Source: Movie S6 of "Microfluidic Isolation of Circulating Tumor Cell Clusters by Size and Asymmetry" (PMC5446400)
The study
The authors build a two-stage continuous-flow chip that uses deterministic lateral displacement (arrays of slightly shifted micropillars) to sort CTC clusters from blood by size (Stage 1) and asymmetry (Stage 2). They test it with cultured CTC clusters from breast cancer patients, spiked into healthy donor whole blood or buffer.

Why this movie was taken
It shows Stage 2 running with whole blood containing CTC clusters beside a co-flow of buffer (PBS). The channel is 30 µm high. The pillars are half "I"-shaped, half ellipsoidal, 77 × 60 µm, with 63 µm lateral gaps; nominal critical diameter is about 30 µm. It is a single grayscale transmitted-light view with no fluorescence. Red blood cells appear dark; the clear region is presumably buffer. The paper's high-speed videos used a Phantom camera; frame rate, playback speed, scale bar and this run's flow rate are not given (most runs: 0.5 mL/h blood). Flow direction is not labelled. Some file frames are repeats.

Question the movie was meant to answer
How do CTC clusters in whole blood move through the Stage 2 pillar array, relative to the blood and buffer streams?

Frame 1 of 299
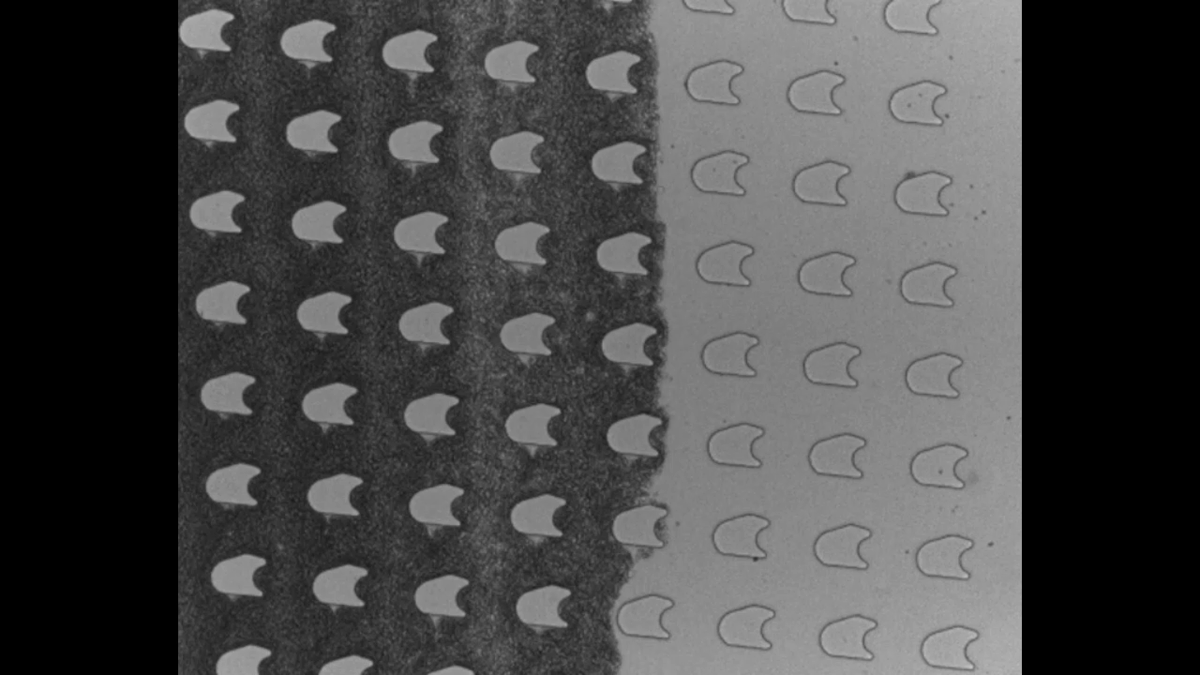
Whole blood and buffer run side by side through the Stage 2 pillar array, and the movie will test whether tumor cell clusters leave the blood while the blood cells stay behind. Packed red cells absorb and scatter light, which darkens their stream. Its sharp edge against the almost cell-free buffer fits laminar flow, where cells this size barely diffuse across streamlines.

In deterministic lateral displacement, small cells follow the fluid as it weaves between pillars, so their net path stays with the stream. A cluster whose effective size exceeds the critical diameter (about 30 µm here) cannot fit within the layer next to the pillar; it is bumped along the tilted pillar line. The 30 µm ceiling probably makes clusters lie flat, so their long axis and rotation matter. Cohesion matters too, since tumor cells must stay joined to act as one large particle.

The streams already look established. Clear, pointed red-cell-poor zones sit at one face of the pillars, probably downstream wakes, which would mean flow from top to bottom. Pillar lines then slant toward the buffer, while the blood edge steps around one pillar instead of following them, as expected for small cells. I cannot identify a definite cluster yet; a single frame cannot confirm motion.

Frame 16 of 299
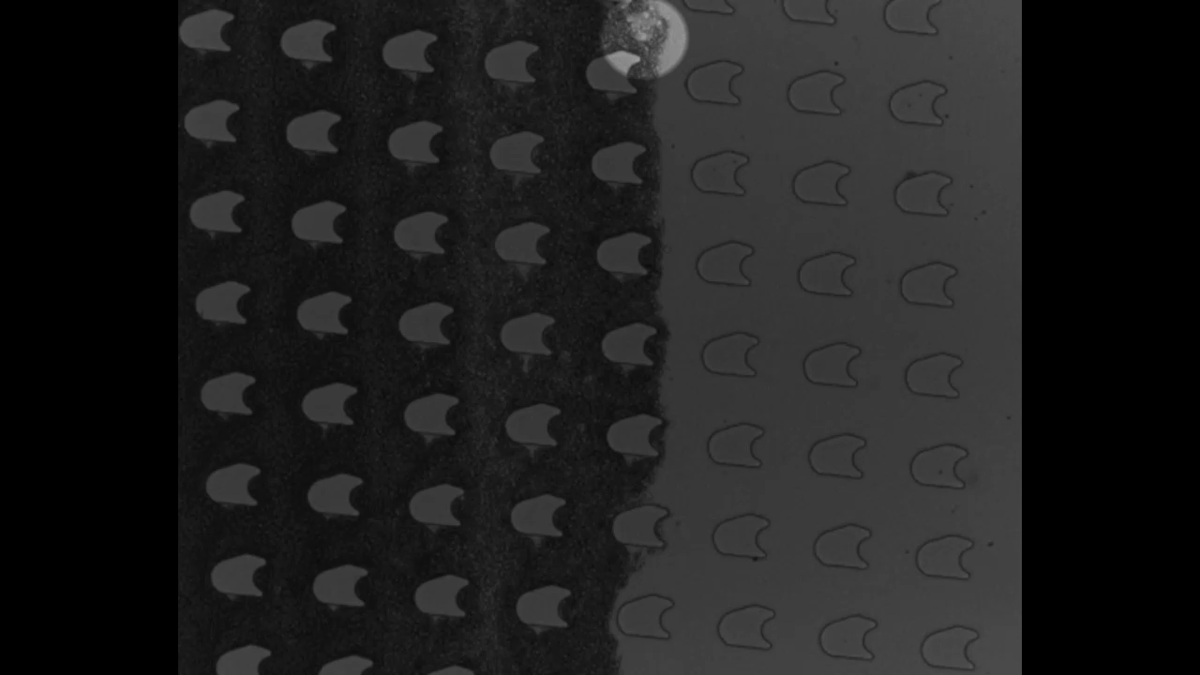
A probable tumor cell cluster has now entered Stage 2 near the blood's edge, in the open space just upstream of the last pillar bathed in blood. It looks like a pale, lumpy, granular patch within the dense red cells, as expected if joined tumor cells displace red cells and absorb less light because they lack hemoglobin. The authors have dimmed the view and spotlit this object, so the overall darkening is not a change in the blood.

The patch came in from the upstream edge after being absent earlier and has already moved a short way in, which supports the top-to-bottom flow I inferred. Judged against the pillars, its visible part is roughly 45–50 µm across, wider than the 30 µm critical diameter, so it should be bumped toward the buffer, but no sideways displacement is visible yet. Cell-cell adhesions such as E-cadherin probably hold it together, though nothing here labels them.

Meanwhile the red-cell border keeps its course apart from bulging slightly around the cluster, so bulk blood remains in its own stream as the cluster arrives.

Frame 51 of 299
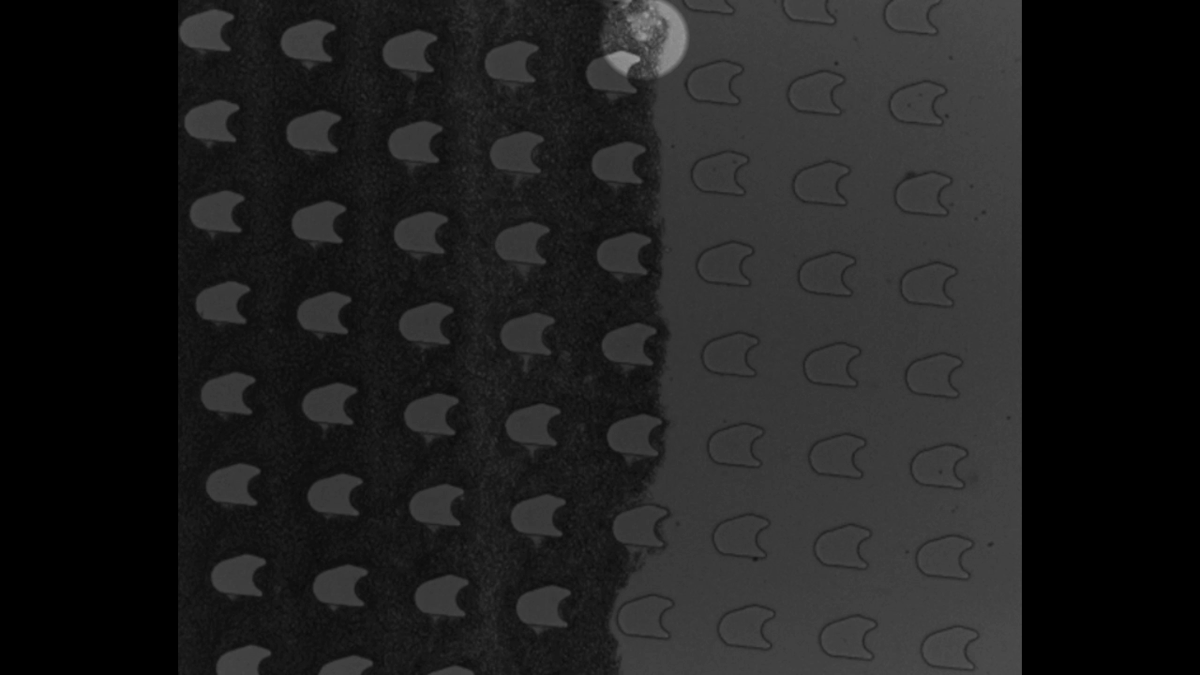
The cluster and the blood around it show no new behaviour over this interval. The probable tumor cell cluster keeps the same outline and position just upstream of the last blood-bathed pillar, and the red cells along the blood's ragged edge also stay in exactly the same arrangement. Flowing blood would replace those cells constantly, and even a blocked cluster would have red cells streaming past it, so playback is almost certainly held on one moment to point out the cluster. The stillness is therefore not evidence that the cluster has lodged, stuck to a pillar or stalled.

It follows that these frames cannot test whether the cluster is bumped, rotates or stays cohesive. What they preserve is its starting point: still largely among red cells, near the margin of the blood, not yet in the gap beside the pillar. Displacement toward the buffer can be judged from there once motion resumes.

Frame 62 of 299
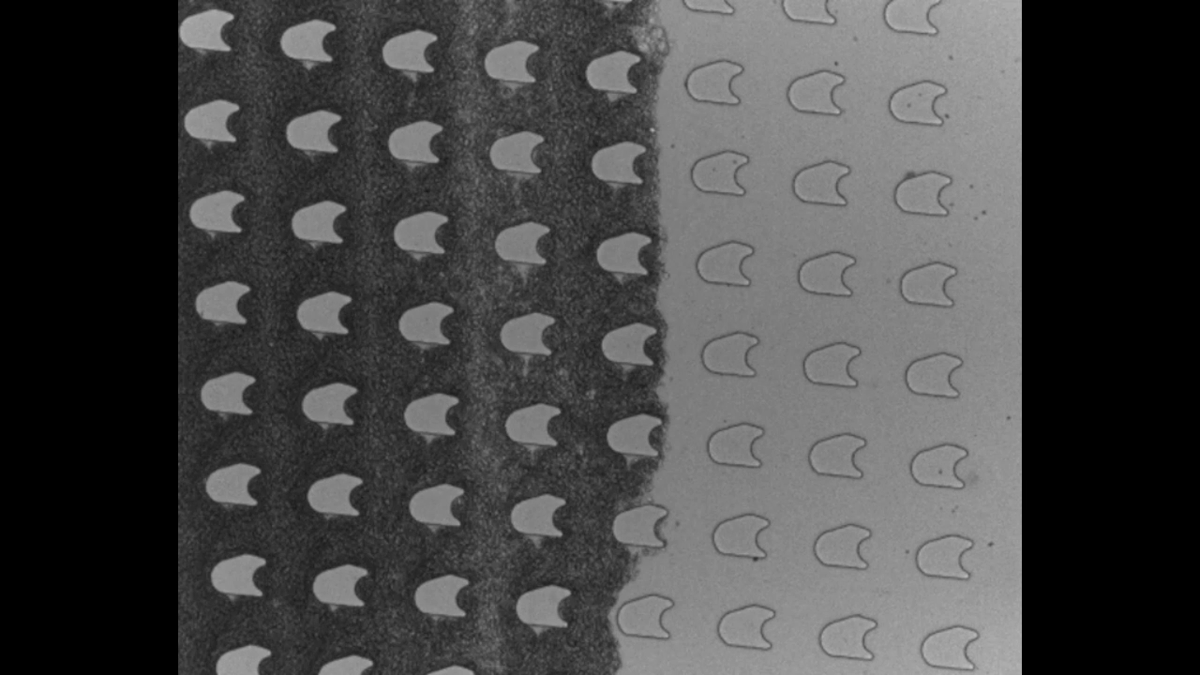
The tumor cell cluster is moving again, advancing toward the gap beside the last blood-bathed pillar while edging toward the buffer. It has moved only about 15–20 µm downstream, judged against the pillars, and its leading cells are now just upstream of the pillar's tip. Playback has left the held moment and the spotlight is gone. The cluster's pale, rounded lumps now lie close to the blood margin, which bulges slightly around them. This motion strengthens the case for top-to-bottom flow and confirms that the earlier stillness was not a stuck cluster.

The sideways shift is small and fits the start of a bump: the pillar probably keeps the cluster's center out of the thin fluid layer that small cells follow around it. Ordinary streamline curvature around the pillar could produce the same shift, so passage past several pillars is needed to tell them apart.

The lumps stay together, suggesting that cell-cell adhesion withstands the local shear, although red cells may hide part of the cluster. Elsewhere the blood border holds its course, so bulk red cells are not following the cluster into the buffer.

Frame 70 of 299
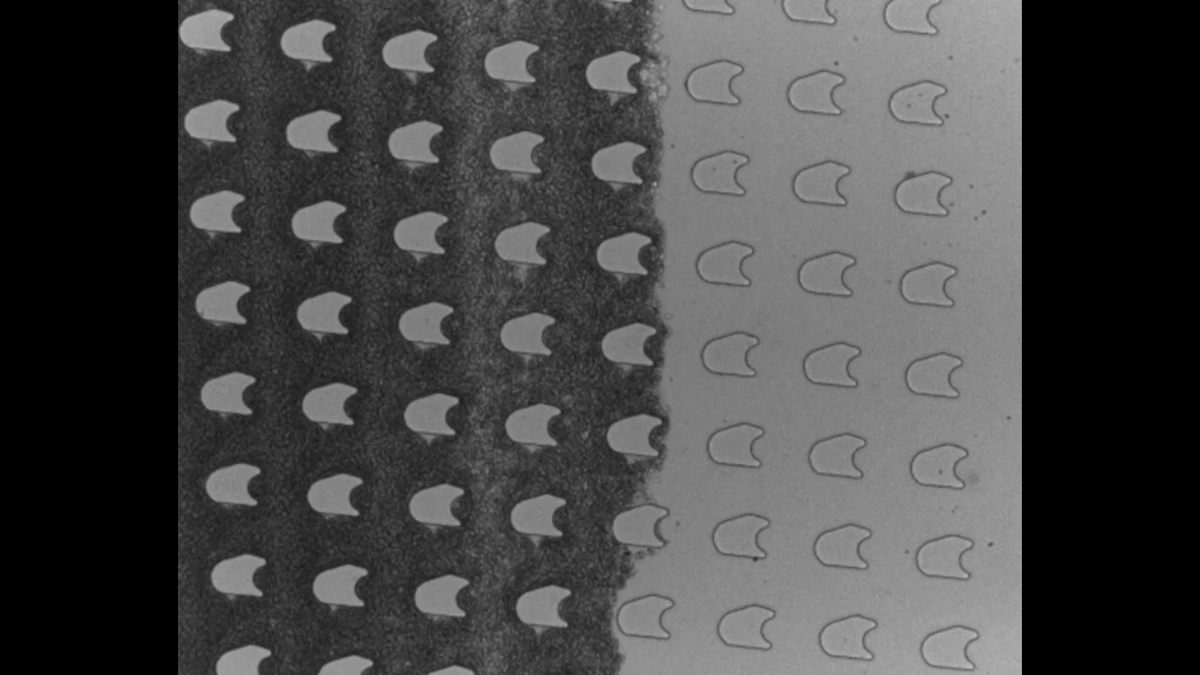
The tumor cell cluster is now passing the grooved, buffer-facing side of the last blood-bathed pillar, traveling mainly downstream with only a slight further shift toward the buffer. Its pale lumps now form a patch stretched along the flow, judged against the pillars roughly 60 by 40 µm, whereas just upstream it looked more compact. The cluster may be turning its long axis into the flow or deforming in the narrow gap, or red cells may simply be uncovering more of it. Even its visible short side is somewhat above the critical diameter, so this cluster could be bumped in any orientation, although turning still changes how far its center stands off the pillar; the half-"I" pillars are probably shaped to make asymmetric clusters rotate.

Red cells fill the pillar's groove and lie between it and the cluster, so I see no direct wall contact. The lumps remain joined, consistent with adhesion withstanding shear. The blood border keeps its course, and the cluster has not yet left it, so bumping is still unproven.

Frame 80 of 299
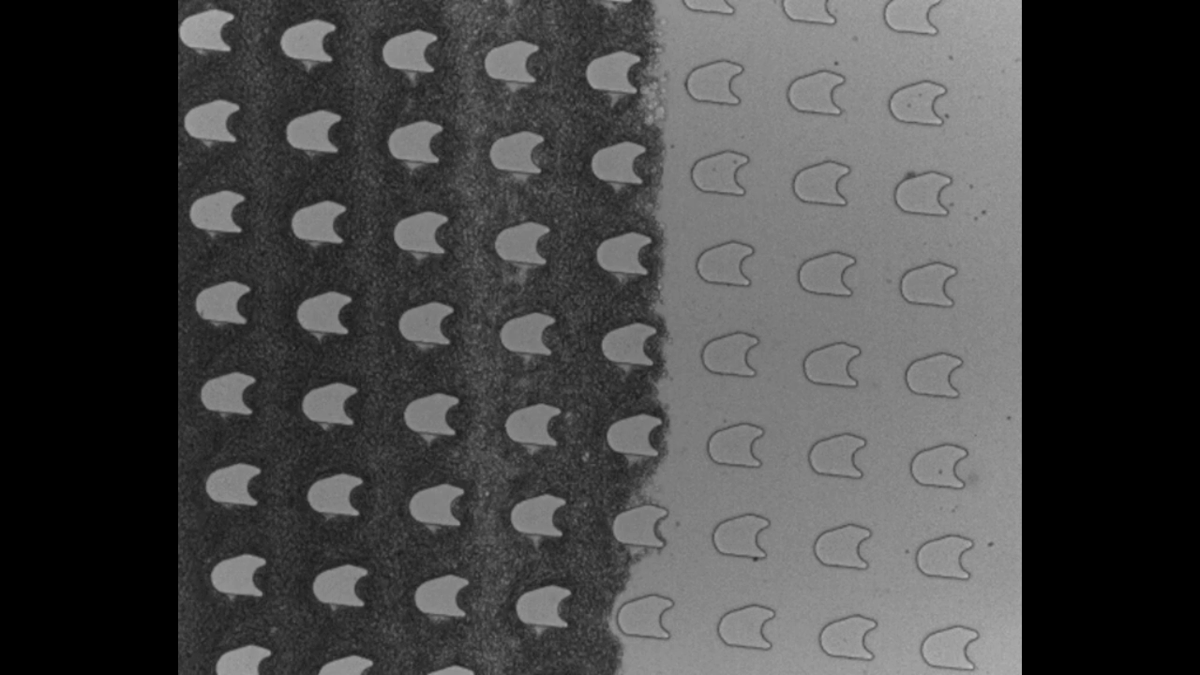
The tumor cell cluster is leaving the grooved side of the last blood-bathed pillar: its leading half is already in the open space before the next row, while its trailing cells are still beside the pillar's downstream tip. It advanced about half a pillar length downstream, with almost no further shift toward the buffer. That fits being carried by the local flow between pillars, since bumping happens only where a pillar restricts the cluster's path.

Several rounded lumps, each roughly 15 µm judged against the pillars and probably individual tumor cells, still travel as one group. Cell-cell adhesion therefore seems to have survived the gap, though the group looks loose and its trailing part is hard to tell from speckle at the blood margin.

The cluster's blood-facing side now lies nearly in line with the buffer-facing tip of the next pillar, which sits slightly nearer the buffer than the last, so that tip could push it outward. The red-cell margin also drifts with the slanting pillars along these upper rows and steps back behind a pillar several rows downstream, so the clearer test of bumping will be whether the cluster stays on the buffer side there.

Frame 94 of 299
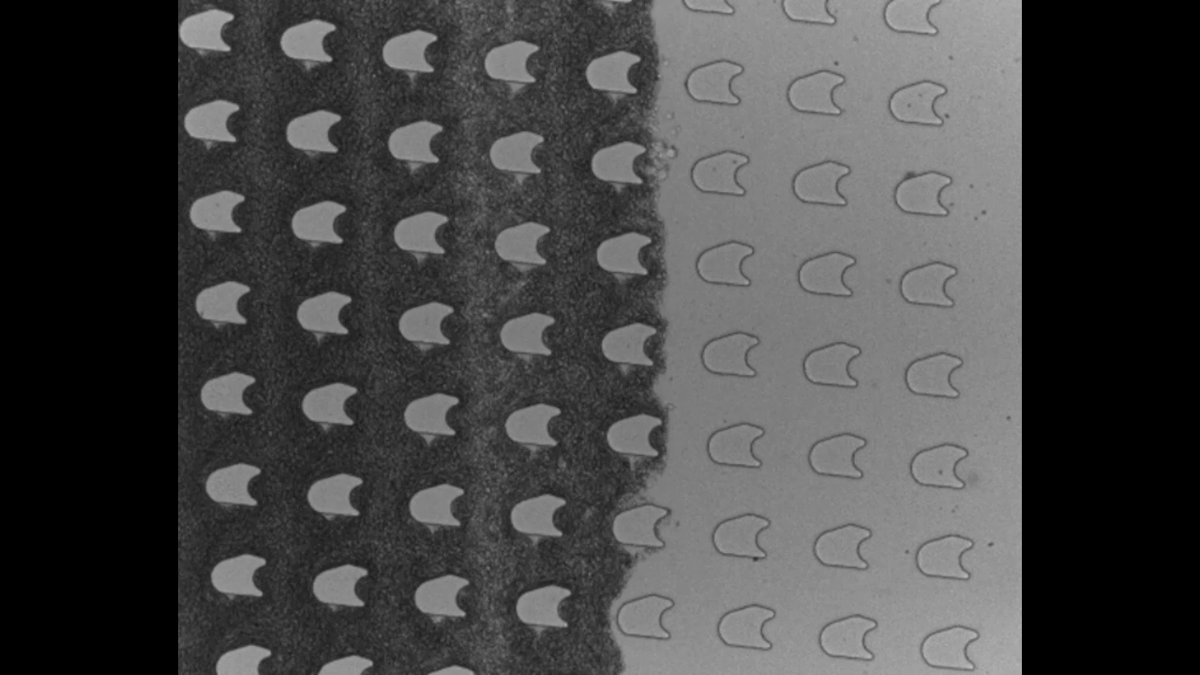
The tumor cell cluster has crossed the space between rows and reached the buffer-facing tip and groove of the next pillar, where it is now emerging from the blood. Its pale lumps protrude past the red-cell margin into buffer, and the group has shifted toward the buffer by roughly 5–10 µm, judged against the pillars, close to the slant of the pillar line over this distance. A bump by the pillar tip could produce this, but so small a shift could equally come from local flow curving around the tip.

The lumps still travel together, consistent with intact adhesion; their outline keeps changing, perhaps from rotation or loosening. A few small round particles follow separately at the margin.

Passage here is not decisive, because the red-cell margin drifts along with the pillars too. Bumping would be shown by the cluster staying on the buffer side of the sixth pillar, where the red cells cross behind it.

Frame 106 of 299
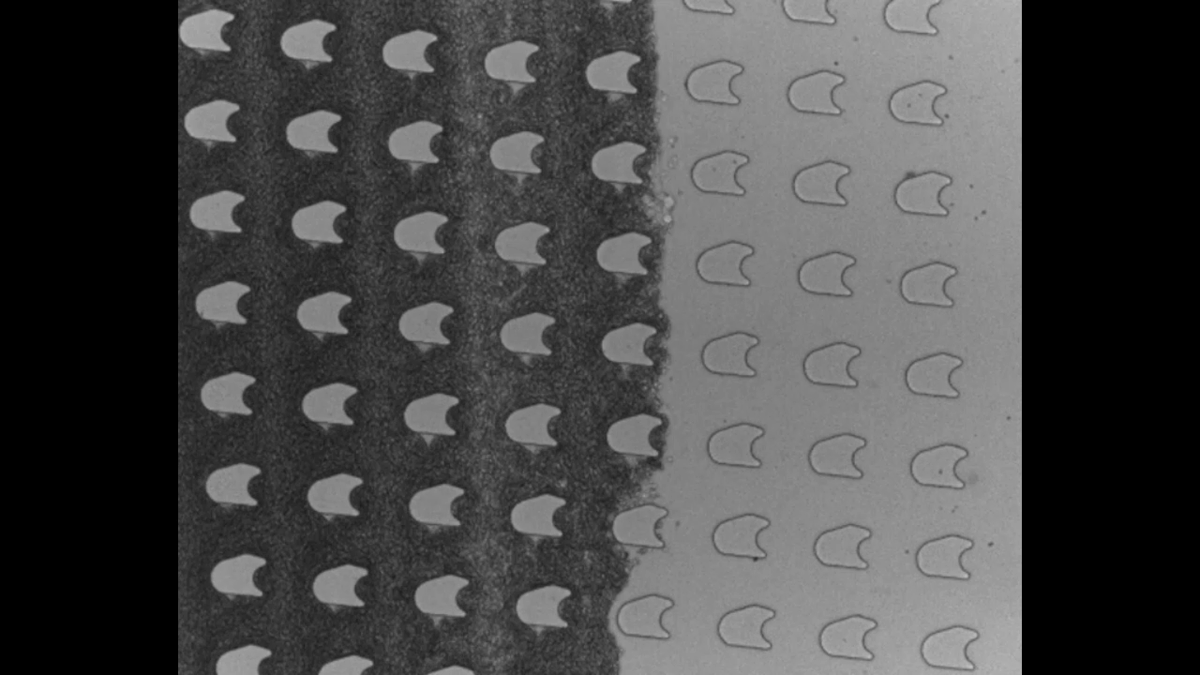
The tumor cell cluster has left the second pillar and is crossing the open space before the third, advancing about one pillar length while keeping almost the same sideways position. It gained no further shift toward the buffer, which fits a cluster carried by local flow between pillars. Its stepwise advance comes from repeated frames, so it does not show sticking at the pillar.

Several rounded, probably tumor, cells still travel as a compact group, so adhesion seems to have held through a second gap, though their changing arrangement suggests rotation or loose packing. A few separate round particles trail at the margin; they were already upstream earlier, so I cannot say the cluster shed them.

The cluster now straddles the blood margin, its blood-facing cells roughly in line with the third pillar's tip. That pillar could push it outward next. The red-cell border downstream is unchanged, so cluster and blood have not yet parted.

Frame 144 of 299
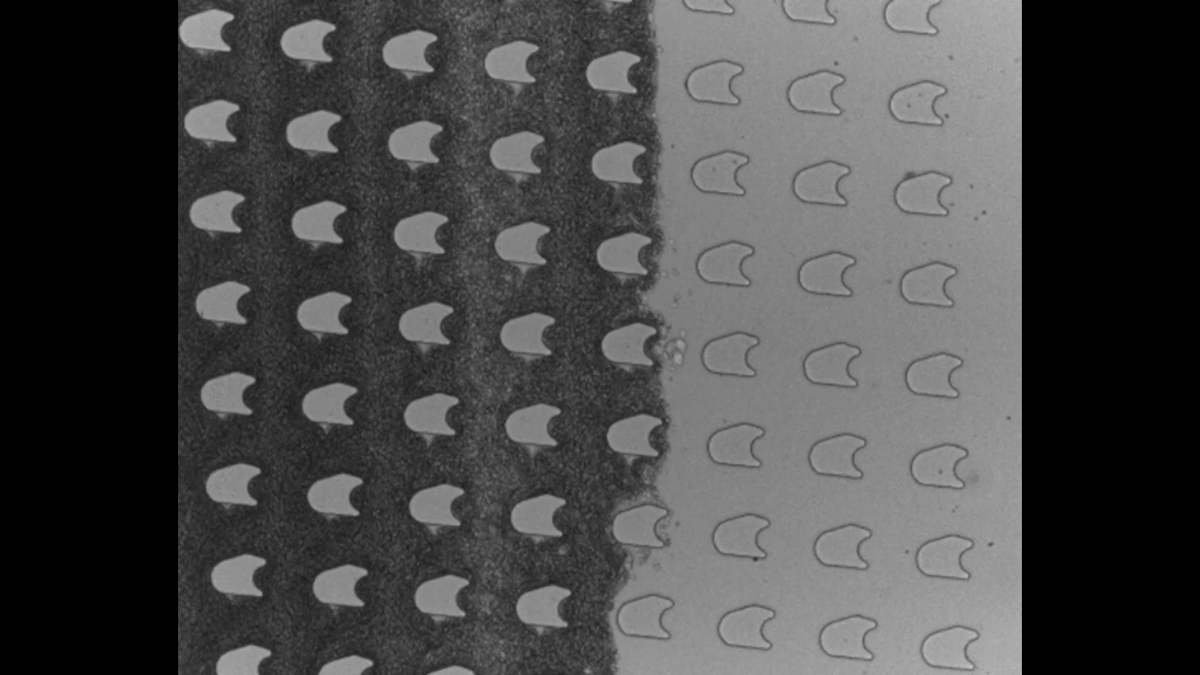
The tumor cell cluster has passed the third pillar and now sits beside the fourth pillar's groove, almost entirely in buffer. It gained roughly 15–20 µm toward the buffer, judged against the pillars, while traveling about one and a half rows, over which the pillar line slants only about 11 µm. The shift was not steady: the cluster slid back a little after the third pillar, then moved out by about 15 µm as it met the fourth pillar's upstream tip. That fits bumping, although curved local flow could still contribute.

As the cluster squeezed past the third pillar, the red-cell margin just upstream dented inward and then refilled. A deeper dent, about 15 µm, now lies upstream of the fourth. The cluster probably obstructs flow through its gap, so more fluid, including buffer, diverts around the pillar's other side. That would make the dent a passing effect of the cluster, not a lasting change in the blood.

The cells drew out along the flow at the third pillar, then became compact again, which suggests rotation or rearrangement while adhesion holds. The blood still steps back downstream, so the separation test remains ahead.

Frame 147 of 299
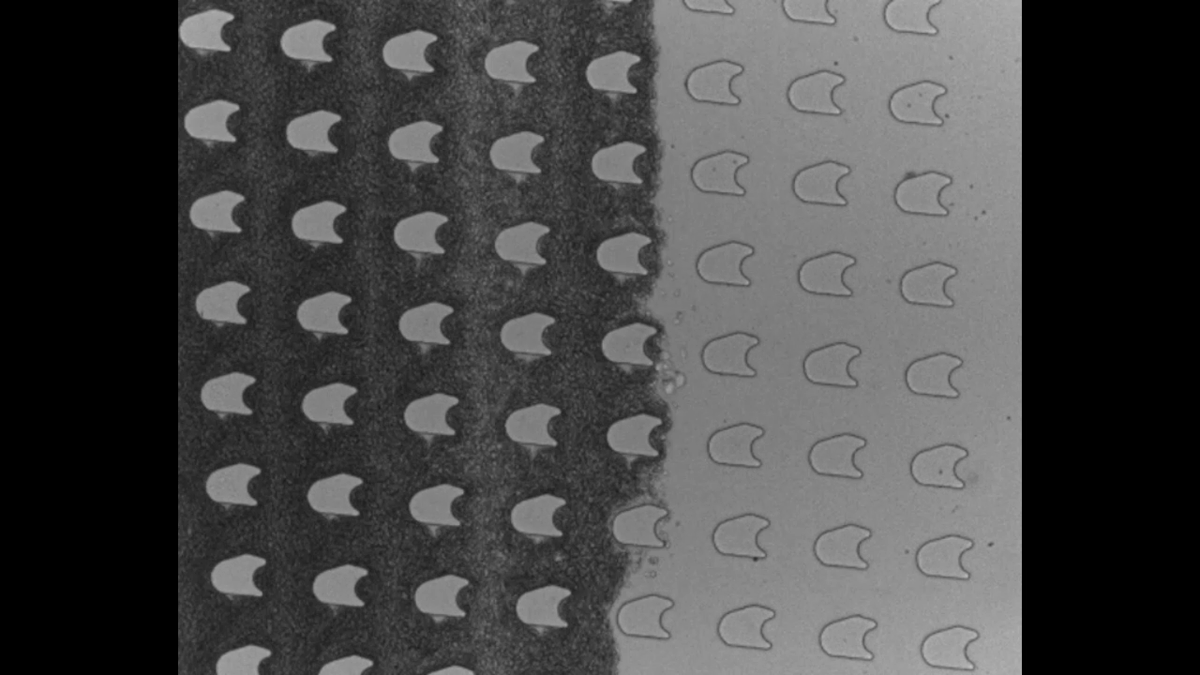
The tumor cell cluster has left the fourth pillar's groove and is crossing toward the fifth, carried about 40 µm downstream, judged against the pillars, in one step after a few repeated frames. It gained no sideways ground; it slid back toward the blood by perhaps 5 µm. Fluid probably closes in behind a pillar after squeezing past it, so this small return fits a cluster riding the local flow between obstacles, with outward pushes coming mainly at the pillars.

The rounded, probably tumor, cells now lie in a slanted file, with their blood-side end trailing. Rotation or loose rearrangement could both explain this, while the cells still touch. The few small round particles following in buffer may be single cells, but I cannot trace them to the cluster.

The red-cell margin bends slightly around the cluster, and the dent upstream remains. Its blood-facing cells line up with the fifth pillar's tip, while the blood still steps back farther downstream, so separation remains untested.

